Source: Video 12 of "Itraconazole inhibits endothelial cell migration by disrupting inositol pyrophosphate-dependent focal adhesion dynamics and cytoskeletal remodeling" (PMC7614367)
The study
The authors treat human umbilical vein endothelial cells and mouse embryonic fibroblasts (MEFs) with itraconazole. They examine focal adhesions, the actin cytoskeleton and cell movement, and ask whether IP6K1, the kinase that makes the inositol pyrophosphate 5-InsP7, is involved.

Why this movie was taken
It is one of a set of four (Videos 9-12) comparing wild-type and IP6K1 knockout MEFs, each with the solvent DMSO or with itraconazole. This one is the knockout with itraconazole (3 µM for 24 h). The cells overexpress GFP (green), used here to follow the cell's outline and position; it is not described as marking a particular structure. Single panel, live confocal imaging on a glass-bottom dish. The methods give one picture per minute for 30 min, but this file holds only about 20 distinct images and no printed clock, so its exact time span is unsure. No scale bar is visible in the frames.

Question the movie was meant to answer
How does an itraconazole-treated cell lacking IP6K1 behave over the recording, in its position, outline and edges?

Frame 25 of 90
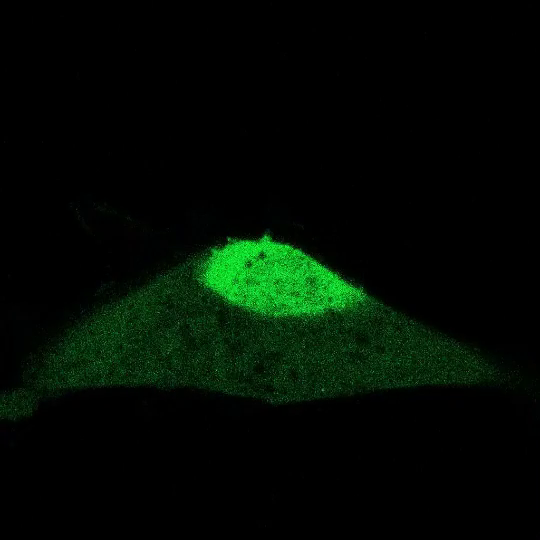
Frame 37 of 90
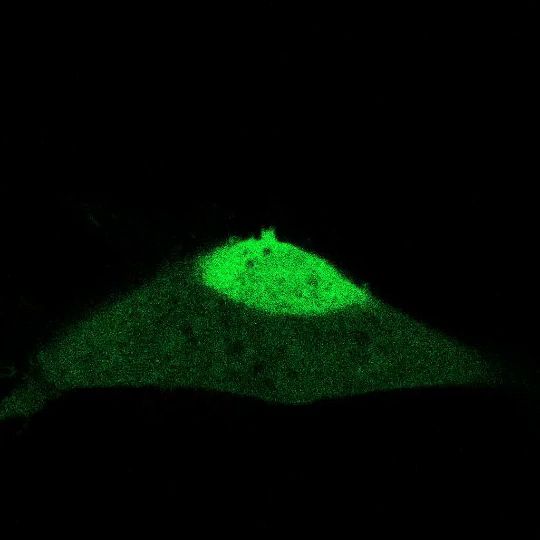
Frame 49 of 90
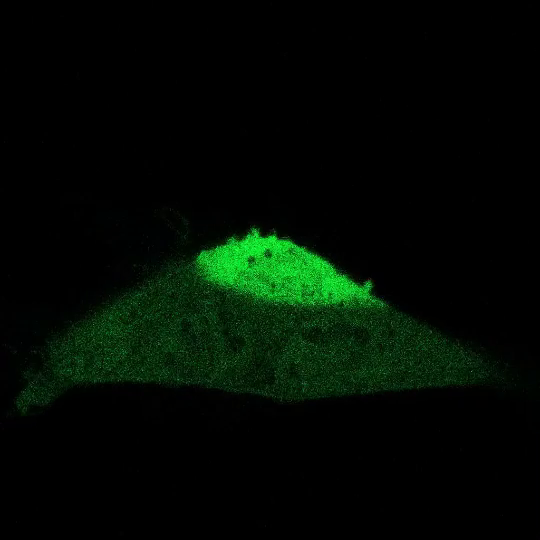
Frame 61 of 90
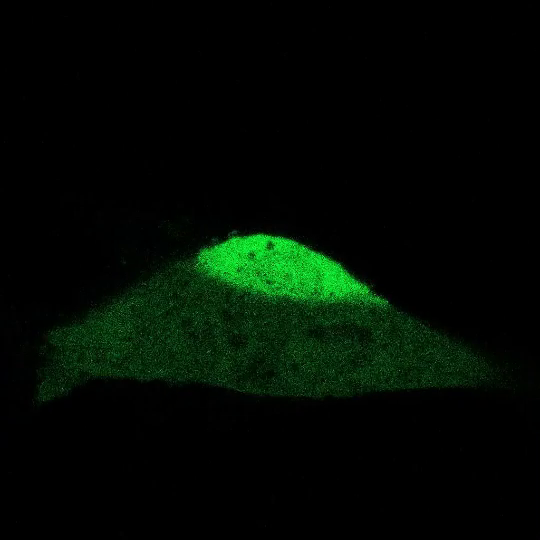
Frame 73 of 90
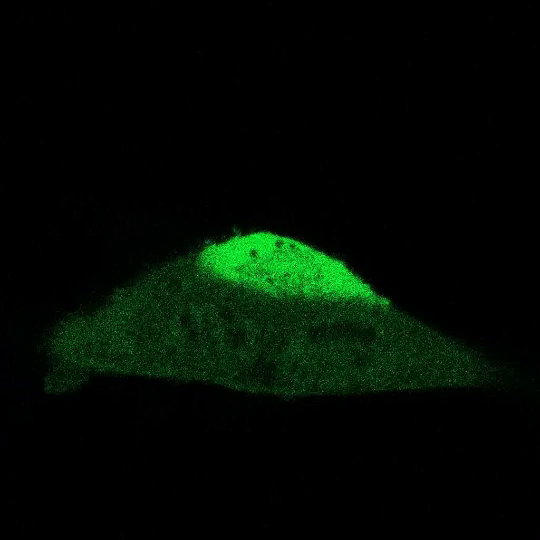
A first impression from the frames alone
Thin spikes and a narrow tail are as bright as the thick body, which thickness alone does not easily explain. Seen: the forked projection (frames 32-37), the far-end spike (44-56), the narrow tail (44-85) and the late forked spikes (80-85) all have about the brightness of the body, roughly fourfold above the sheet, and the step at the sheet-facing border is abrupt. Known: free GFP diffuses through continuous cytoplasm within seconds, so one cell should have an even concentration, and thin parts should look dim like the sheet. Inference: the bright body has a higher GFP concentration and is a second cell lying on or against the dim one, or the focal plane runs above most of the sheet. This goes further than the notes, which took spike brightness as a sign of thick cytoplasm. It matters because under the two-cell reading the protrusions and the retraction belong to different cells, and 'one cell' outline or displacement measurements would be mixed.

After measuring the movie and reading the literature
Bright spikes do not prove two cells
In this one cell image series the spikes on the bright part are as bright as its thick part in about half of the pictures, but control cells in the same paper also show bright edge folds beside a dim sheet, so brightness alone cannot tell whether there are one or two cells here.

The tests that would settle this (FLIP, a z-stack, a nuclear stain) do not exist for the movie. What follows is therefore a lean.

The first reader noticed that small spikes on the bright body are as bright as the body itself and argued that thickness does not easily explain this, so the body may be a second cell.

The brightness is partly as described. In 15 distinct images the body is 4.2-4.4 times the sheet, with under 0.6% saturated pixels. A narrow edge structure reaches at least 0.85 of the body in 7 of 15 images. The main spikes reach 0.91-1.19 of the body. But another projection reaches only 0.79, the late fork is 6-21 pixels wide, and the tail dims from 180 to 106 as it narrows.

The inference does not follow from brightness. A confocal microscope collects one slice: anything taller than the slice looks equally bright, and a thinner lamella looks dim. In the wild-type DMSO control the lamella is 2.0-4.3 times dimmer than the body, yet edge ruffles reach 0.88-1.06 of it; bright edge structures occur in 22 of 30 images there, but only 4 of 30 with wild-type plus itraconazole. Borders in both controls are about as abrupt as here. These are single cells, one per condition, so nothing can be said about genotype or drug.

Evidence for one cell: body plus sheet has the area of one control cell, the body alone about a fifth; the body holds an oval like the controls' nuclei and the sheet shows no clear one by eye; the tail runs along the sheet margin. Evidence against: the sheet is flatter than control lamellae (CV 0.13-0.14 against 0.19-0.36), neighbouring cells in control fields differ 3-11-fold in GFP, and the body outline moves while the nearby sheet margin stays. A nucleus could lie hidden beneath the body, and the automatic search for one failed its control. I put one cell at 52% and two at 40%.

The source paper prints the cell in Fig. 6B as a motility example; the text and supplementary legends read do not discuss its brightness. Thick ruffles and a thick nuclear region beside a thin sheet are known in fibroblasts (PMC7463699).

What remains is a modest caution: the number of cells in this one example is unresolved, so its outline and displacement should not be measured as one cell until that is checked.

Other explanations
A. Two touching or overlapping cells with different GFP levels (about 40%). For: flat sheet; sharp step; ratio constant at 4.2-4.4 while the body changed area 8,350-9,860 px; MEF neighbours in control fields differ about 3-11-fold (67 and 36 vs 201; 14 vs 159). The body's lower border withdrew 17-25 px and its upper right outline rose about 20 px while the sheet margin at x=400-430 moved 3 px or less; one cell could do this too. Against: total area of one control cell, shared outline, no clear second nucleus. The sheet's nucleus could lie under the body. Two of four tracked sheet spots moved about 7-12 px in the same direction as the withdrawing border, the other two mainly sideways: mixed.
B. Optical or display artefact as sole cause (about 5%). Saturation excluded; body and sheet rise 5-8% after image 1, then stay flat, so no large drift. A non-linear display could change the ratio but not create the pattern.
C. GFP bound or restricted within one cell (about 3%). No evidence for it; GFP is described only as overexpressed.

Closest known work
Nearest: PMC7463699 (opened, passages): quantitative phase imaging of Rat2 fibroblasts. Peripheral ruffles and the protruding edge hold more dry mass than the transition region behind; the nucleus region holds high mass; Rack1-depleted cells show mass 'sharply dropping from the nuclear area'. Same: thick edge folds and nuclear body beside a thin sheet in one cell. Differs: label-free, not a single confocal GFP section; no IP6K1 loss or itraconazole.
PMC8042924 (opened, passages): light-sheet imaging of dorsal ruffles, mean thickness 0.83 um. Same: ruffles stand up and can cross an optical section. Differs: RPE-1, optogenetic Rac1.
PMC8418531 (not opened; abstract): artefacts at low-volume cell edges in ratio imaging.
PMC4913618 (not opened; abstract): IP6K1 deletion reduces migration.
PMC4761371 (not opened; abstract): contact inhibition between cells; relevant only to the two-cell rival.
Left as new: nothing biological; only an unresolved doubt about the cell count in one published example.

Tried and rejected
Saturation as the cause of equal brightness: rejected. Intensity over time as a test of shared cytoplasm: uninformative, both nearly flat. Automatic filter for a second nucleus: discarded, because it picked the lamella in the WT itraconazole control and a vacuole area in the sheet; only the by-eye comparison with rescaled controls is kept. A dim patch with dark spots in the sheet was considered as a second nucleus; tracked spots change their spacing (one drifts up 12 px, another right 12 px), so they look more like vacuoles; not decisive. Outline extrapolation: body bulges about 10-20 px beyond the right margin; left side unreliable after tail retraction. Sheet flatness was added as a test and came out against the one-cell reading; the region choice in controls was manual.

